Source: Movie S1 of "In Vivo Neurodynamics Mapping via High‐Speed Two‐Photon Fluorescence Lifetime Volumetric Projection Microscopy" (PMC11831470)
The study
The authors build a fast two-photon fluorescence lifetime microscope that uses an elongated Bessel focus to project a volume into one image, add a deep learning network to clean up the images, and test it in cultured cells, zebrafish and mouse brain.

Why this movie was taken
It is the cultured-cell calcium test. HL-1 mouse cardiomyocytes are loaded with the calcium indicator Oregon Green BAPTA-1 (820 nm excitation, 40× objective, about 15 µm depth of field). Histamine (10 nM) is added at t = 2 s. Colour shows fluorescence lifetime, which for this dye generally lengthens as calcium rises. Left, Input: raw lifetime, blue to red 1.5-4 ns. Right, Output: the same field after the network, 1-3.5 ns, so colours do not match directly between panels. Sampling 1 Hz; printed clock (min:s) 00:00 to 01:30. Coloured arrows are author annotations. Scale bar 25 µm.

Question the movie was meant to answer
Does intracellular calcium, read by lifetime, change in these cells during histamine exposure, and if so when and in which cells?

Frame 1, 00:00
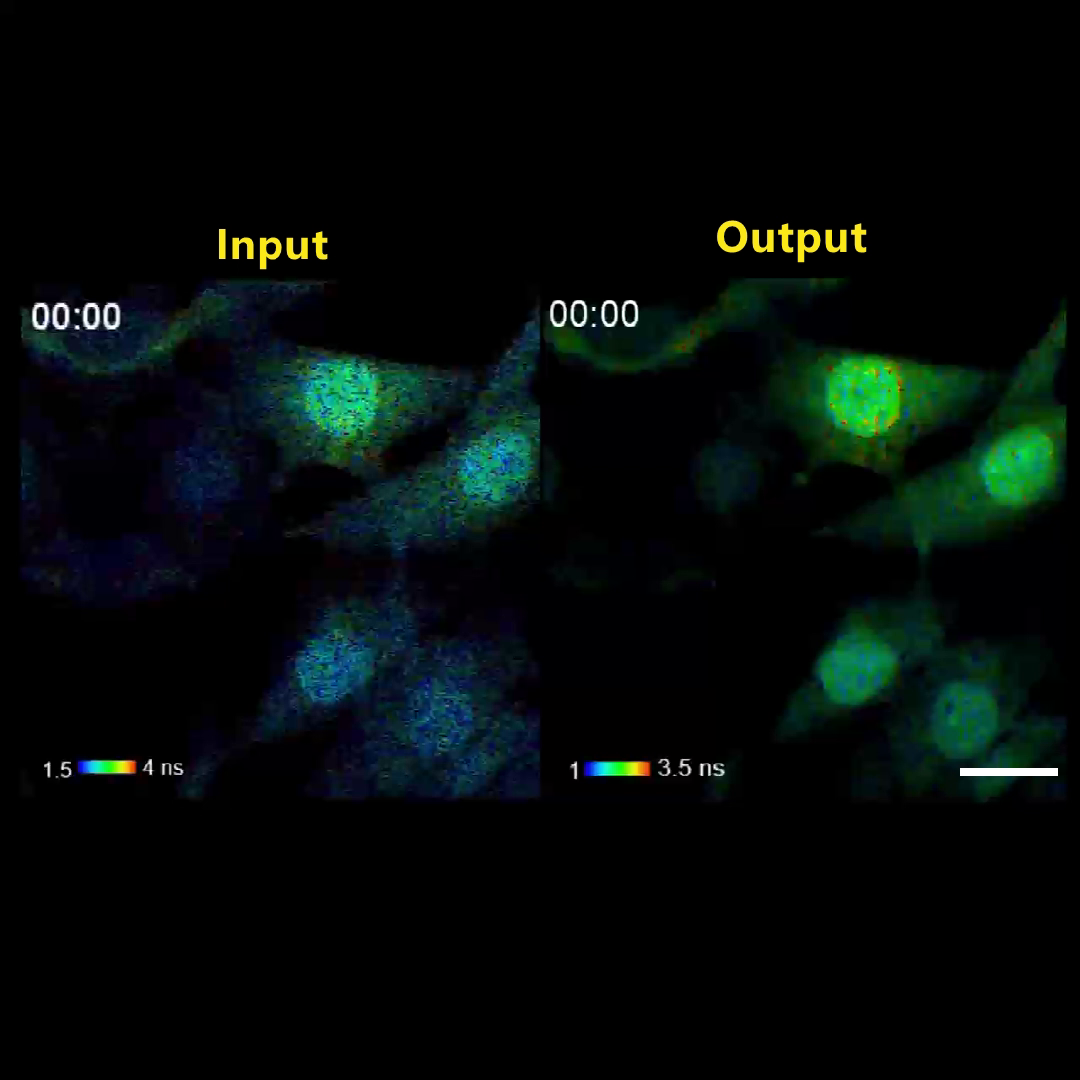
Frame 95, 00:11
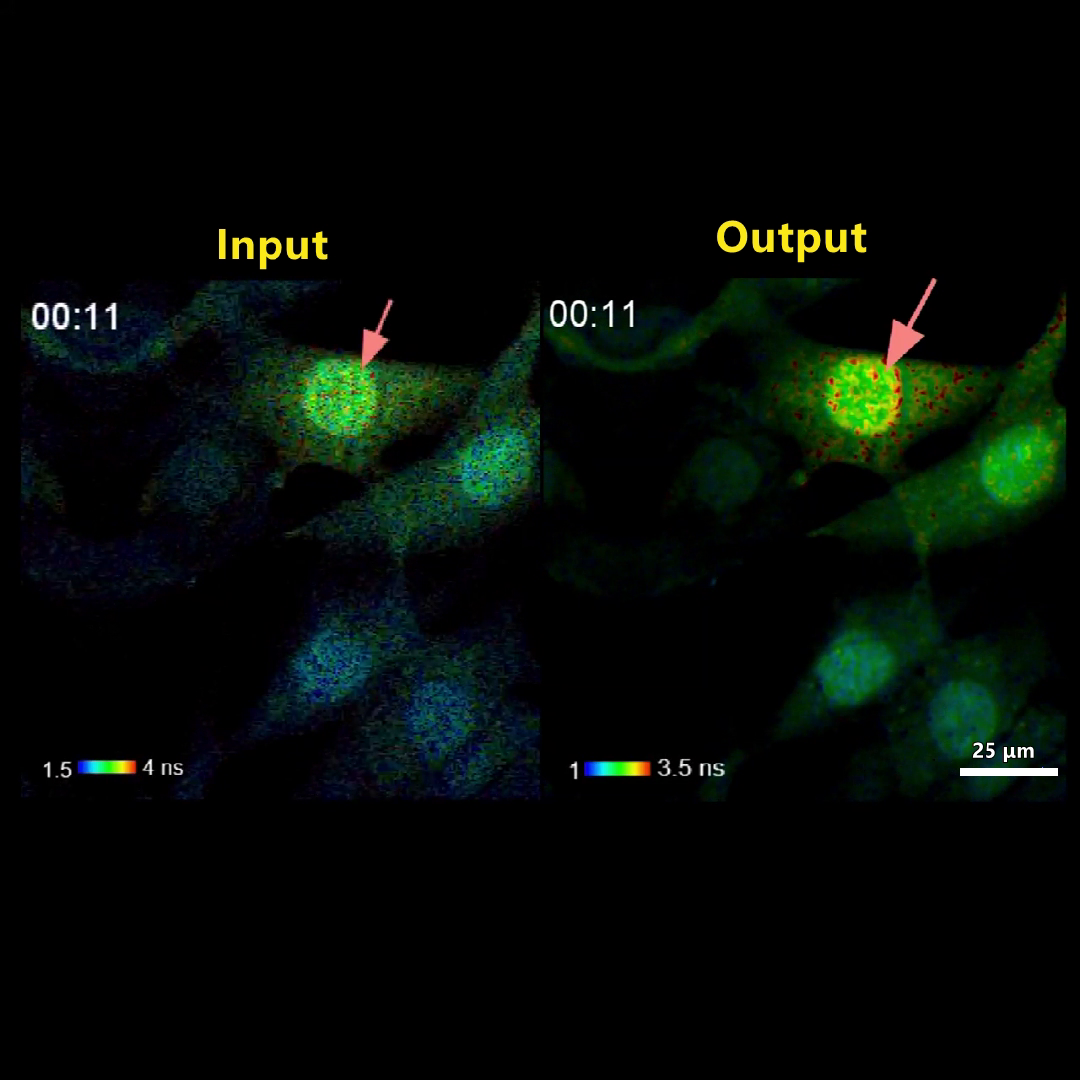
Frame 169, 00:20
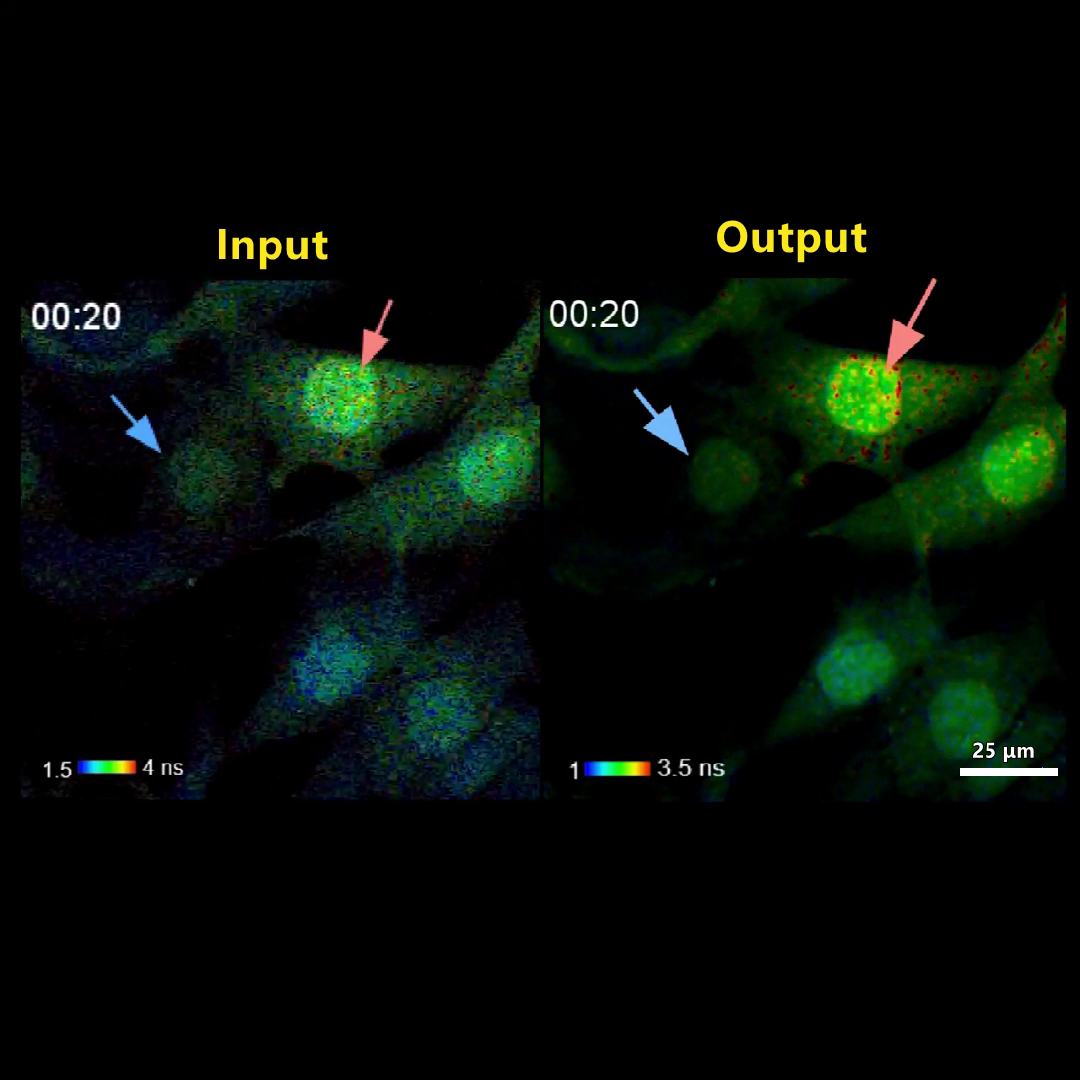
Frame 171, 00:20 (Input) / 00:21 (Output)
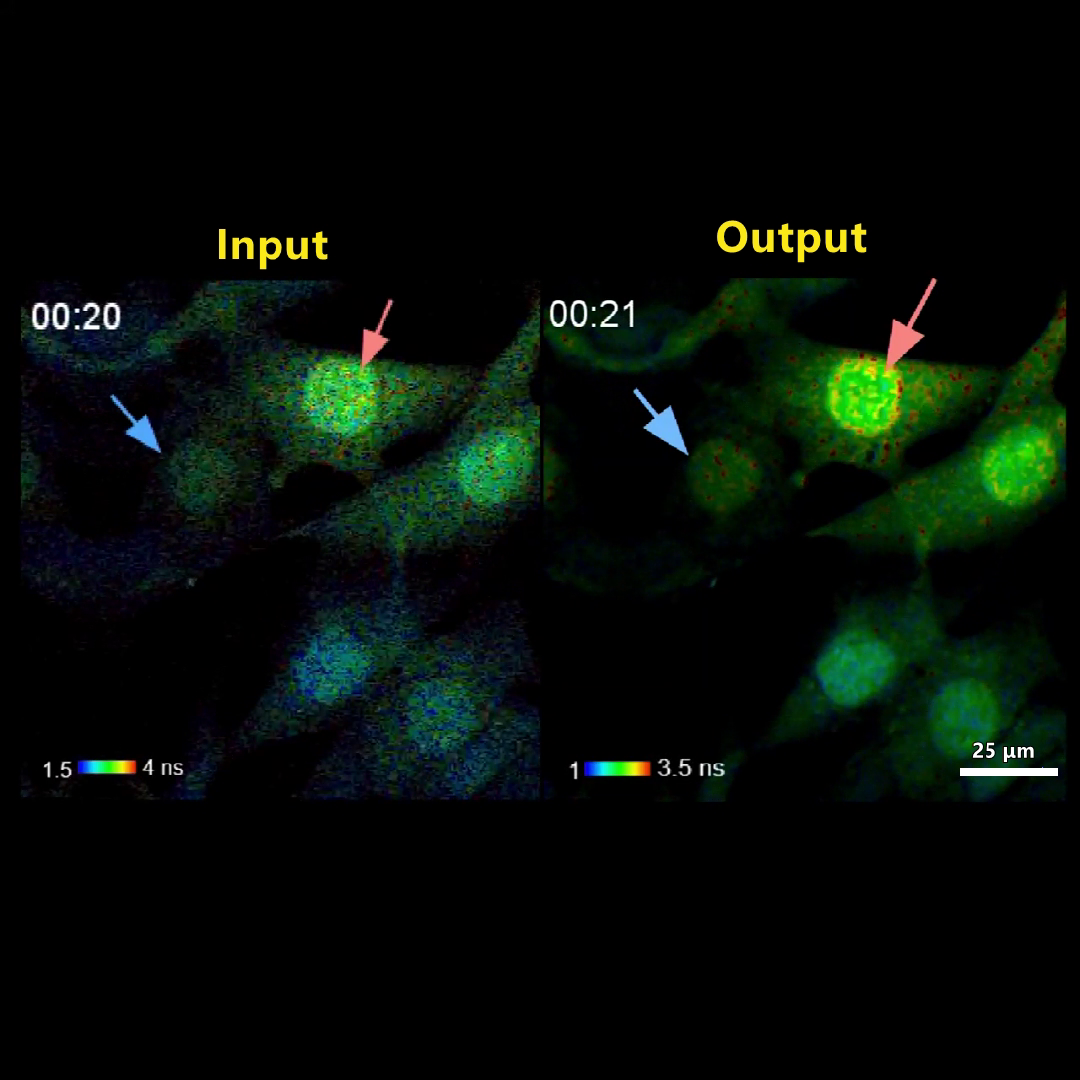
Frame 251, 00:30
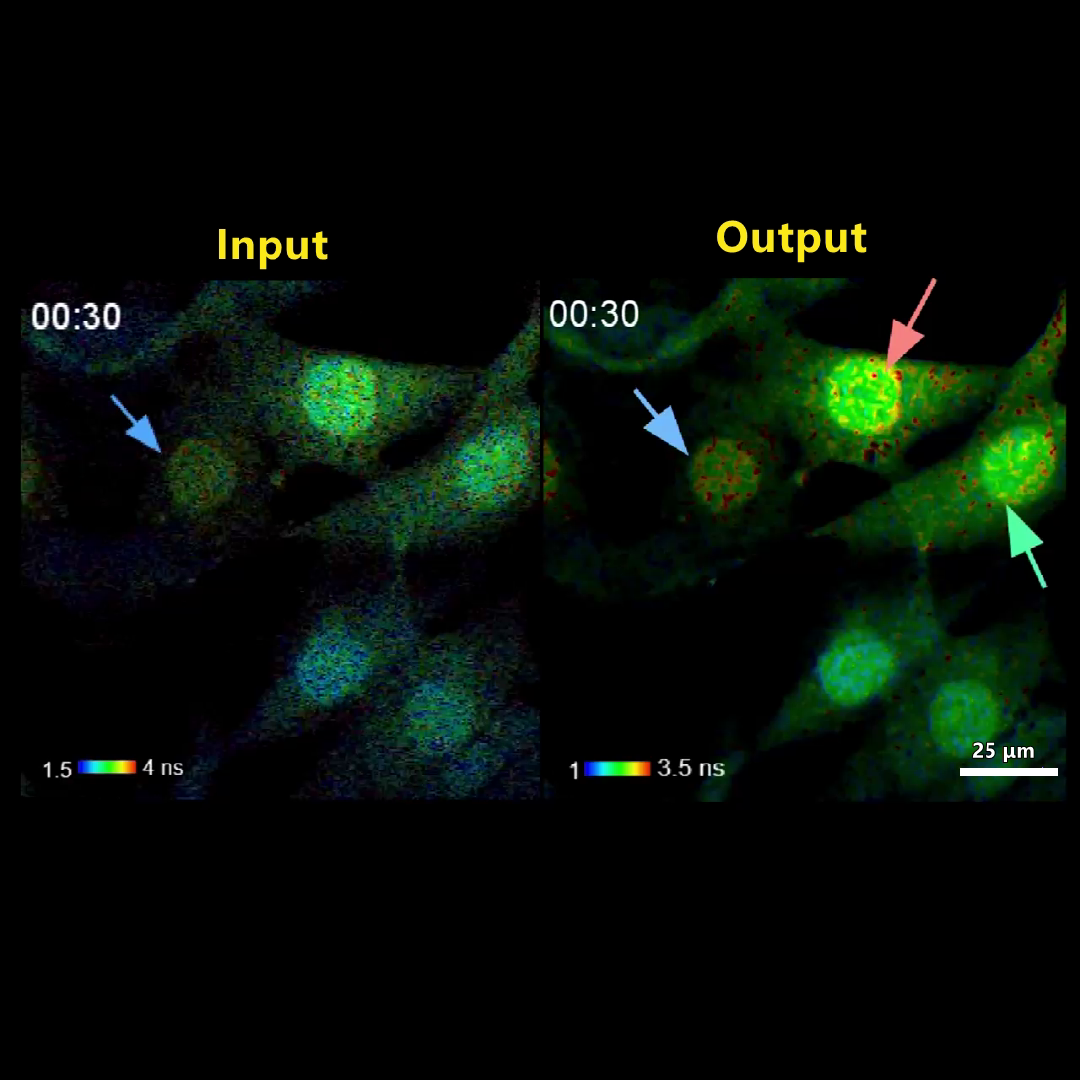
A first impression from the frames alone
The abrupt responders are all dim cells: dye load may shape the response. The three abrupt, large lifetime rises occur in dim regions, while the bright right-hand cell and lower pair give slow, shallow climbs. A high-affinity calcium dye also buffers calcium, so heavy loading can slow and flatten a transient. Dim cells would be less buffered and could show sharper release. Alternatively, a fixed short-lifetime background weighs more in dim cells at rest and less when the dye brightens, which would exaggerate their range. So the two response classes may partly reflect the indicator. The bright upper cell rises fairly fast, and the dim upper-left cell does not respond, so dye load is not the sole factor.

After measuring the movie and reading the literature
Abrupt calcium rises are not just dim cells
Three of four faint regions jump suddenly, but the brightest cell rises just as fast and faint parts of slow cells stay slow, so indicator brightness does not explain the speed of response, while its link with response size cannot be separated from resting calcium.

The decisive tests of dye load (a loading series, a low-affinity dye, undyed cells, many cells) cannot be run on this movie. What follows is one field and eight regions.

Three of four faint regions lengthen their lifetime suddenly by about 1 ns: a left nucleus and a left-margin patch near 19 s, and a top-edge strip near 86 s. All three show in both panels, well above noise, with 1.7- to 1.9-fold brightening. The right cell and lower pair climb 0.5-0.7 ns over about a minute. That part of the observation is seen.

The generalisation fails. The single brightest cell also rises in 5 s, as fast as the faint nucleus, so fast responders are three dim regions and the brightest one. The nucleus and patch follow each other within a second and may be one cell. The fourth faint region does not respond. Rise time does not track brightness among seven responders (rho 0.48 and 0.31, not significant).

Size is different, and this counts against a flat dismissal: amplitude falls with brightness among responders (rho -0.86 and -0.93). But in the five arrowed cells resting lifetime ranks exactly with brightness. Because this dye brightens with calcium, low resting calcium with more headroom predicts the same pattern as light loading. The movie cannot separate them.

Faintness on screen is not itself the cause. In the denoised panel, faint parts of slow cells keep about half or less of the faint cell's slope and amplitude. Raw faint blocks do have noisier, larger slopes, a bias in the first reader's direction.

Background was tested by adding constant light to measured traces. At 1.6 ns it shrank amplitudes. With a very short background (0.5 ns) and a strongly compressed display, amplitudes grew by up to about 20%; a one-minute climb then shortened to about 40 s, never to 5 s. Background might modestly inflate size but does not create abruptness. Published simulations find weaker sensors give smaller responses.

Dye buffering is established in principle and remains untested here as a modifier of amplitude. As an account of speed it conflicts with the brightest cell.

The paper already plots the five arrowed cells, with bright cell 1 and faint cell 2 both transient (Fig. 3D), and comments only on varied timing. Fig. S9 could not be opened. Cell-specific histamine responses are known in HeLa cells. I judge this most likely ordinary heterogeneity; its cause is not shown.

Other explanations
A. Dye buffering flattens or slows bright cells (about 0.2 as main cause of speed or size; not excluded as a modifier of amplitude). For: amplitude-brightness correlation; dye content estimated with assumed OGB-1 constants and equal thickness is 0.27-0.30 of cell 1 in the faint cell, 0.54-0.88 in the slow cells; indicators act as buffers (PMC1800305; delay of 5- to 20-fold cited second-hand in PMC2835761). Against: cell 1 has the highest estimate and is among the fastest. Test by dye dose: cannot be run.
B. Fixed short-lifetime background exaggerates dim cells (about 0.1). Adding 1.6-ns background shrinks amplitude at all fractions and all display gammas tried; removing 20-60% at 1.5 ns leaves the faint cell about 1 ns. Result against my reading: if the display is strongly gamma-compressed (2.2) and the background very short (0.5 ns), amplitude of the faint cell is inflated to 1.16 ns (about 20%) and of cell 4 from 0.48 to 0.58 ns; slow rises then shorten to about 40 s, never to 5 s. So background can modestly inflate size under those assumptions but not make a slow cell abrupt. (For cell 1 this test is uninformative on intensity, since it is the reference.) FLiSimBA simulations find response amplitude grows with sensor brightness (PMC12367299).
C. Noise, display or network artefact (about 0.03 for the jumps). For: within cells, dim Input blocks have larger maximum slopes (rho -0.70 to -0.87 in cells 1, 3, 4, 5) and larger amplitudes (-0.28 to -0.68), a bias in the direction of the first reader's claim; weaker in Output slopes (-0.20 to -0.73). Against: jumps in both panels, many times the noise, with brightening.
D. Movement or focus: not ruled out for the top strip (frame edge, about 4 s).

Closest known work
Nearest: PMC12367299 (opened at passages): simulations showing lifetime and lifetime-response amplitude depend on sensor brightness through autofluorescence, background and afterpulse. Same concern; opposite direction for size (dim gives smaller responses); no OGB-1 or histamine. What is left as new: only an uncontrolled negative association of amplitude with brightness among 7 responders in one movie.
PMC1800305 (opened at passages): theory of the indicator as an added buffer altering calcium time course; no lifetime or cell comparison.
PMC2835761 (opened at passages): BAPTA-based dye induces calcium spikes in neurons dose-dependently; there high load creates spikes.
PMC3903530 (opened at passages): cell-specific histamine calcium patterns in HeLa cells from IP3 production; different cells, 1-10 uM.
PMC4622934 (opened at passages): two-photon OGB-1 lifetime; doubling the dye did not change resting calcium; resting levels only.
PMC10659987 (opened at passages): chemical dyes dose-dependently impair cardiomyocyte contraction.
PMC4285738 (opened at passages): high- versus low-affinity dye at frog terminals.
PMC8436763 (opened at passages): OGB-1 lifetime calibration in axons.
PMC11550887 (abstract opening only): review of calcium buffering.

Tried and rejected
Spearman tests were not taken as proof either way: they count the left patch separately, include a truncated edge event, and use brightness that itself reports calcium. Within-cell block correlations first looked like support for a dim-fast link; they weaken in Output and dim blocks do not reach the faint cell's values, so they were read as noise bias. Intensity rise time relative to cell 1 was rejected for cell 3. No stable intensity reference exists (upper-left cell considered). The cytoplasm ROI of cell 2 was discarded because the arrow crosses it. The earlier statement that background shrinks amplitude was narrowed after the gamma and lifetime scan. The dye-content estimate rests on assumed constants and is weak. Fig. S9 could not be opened.

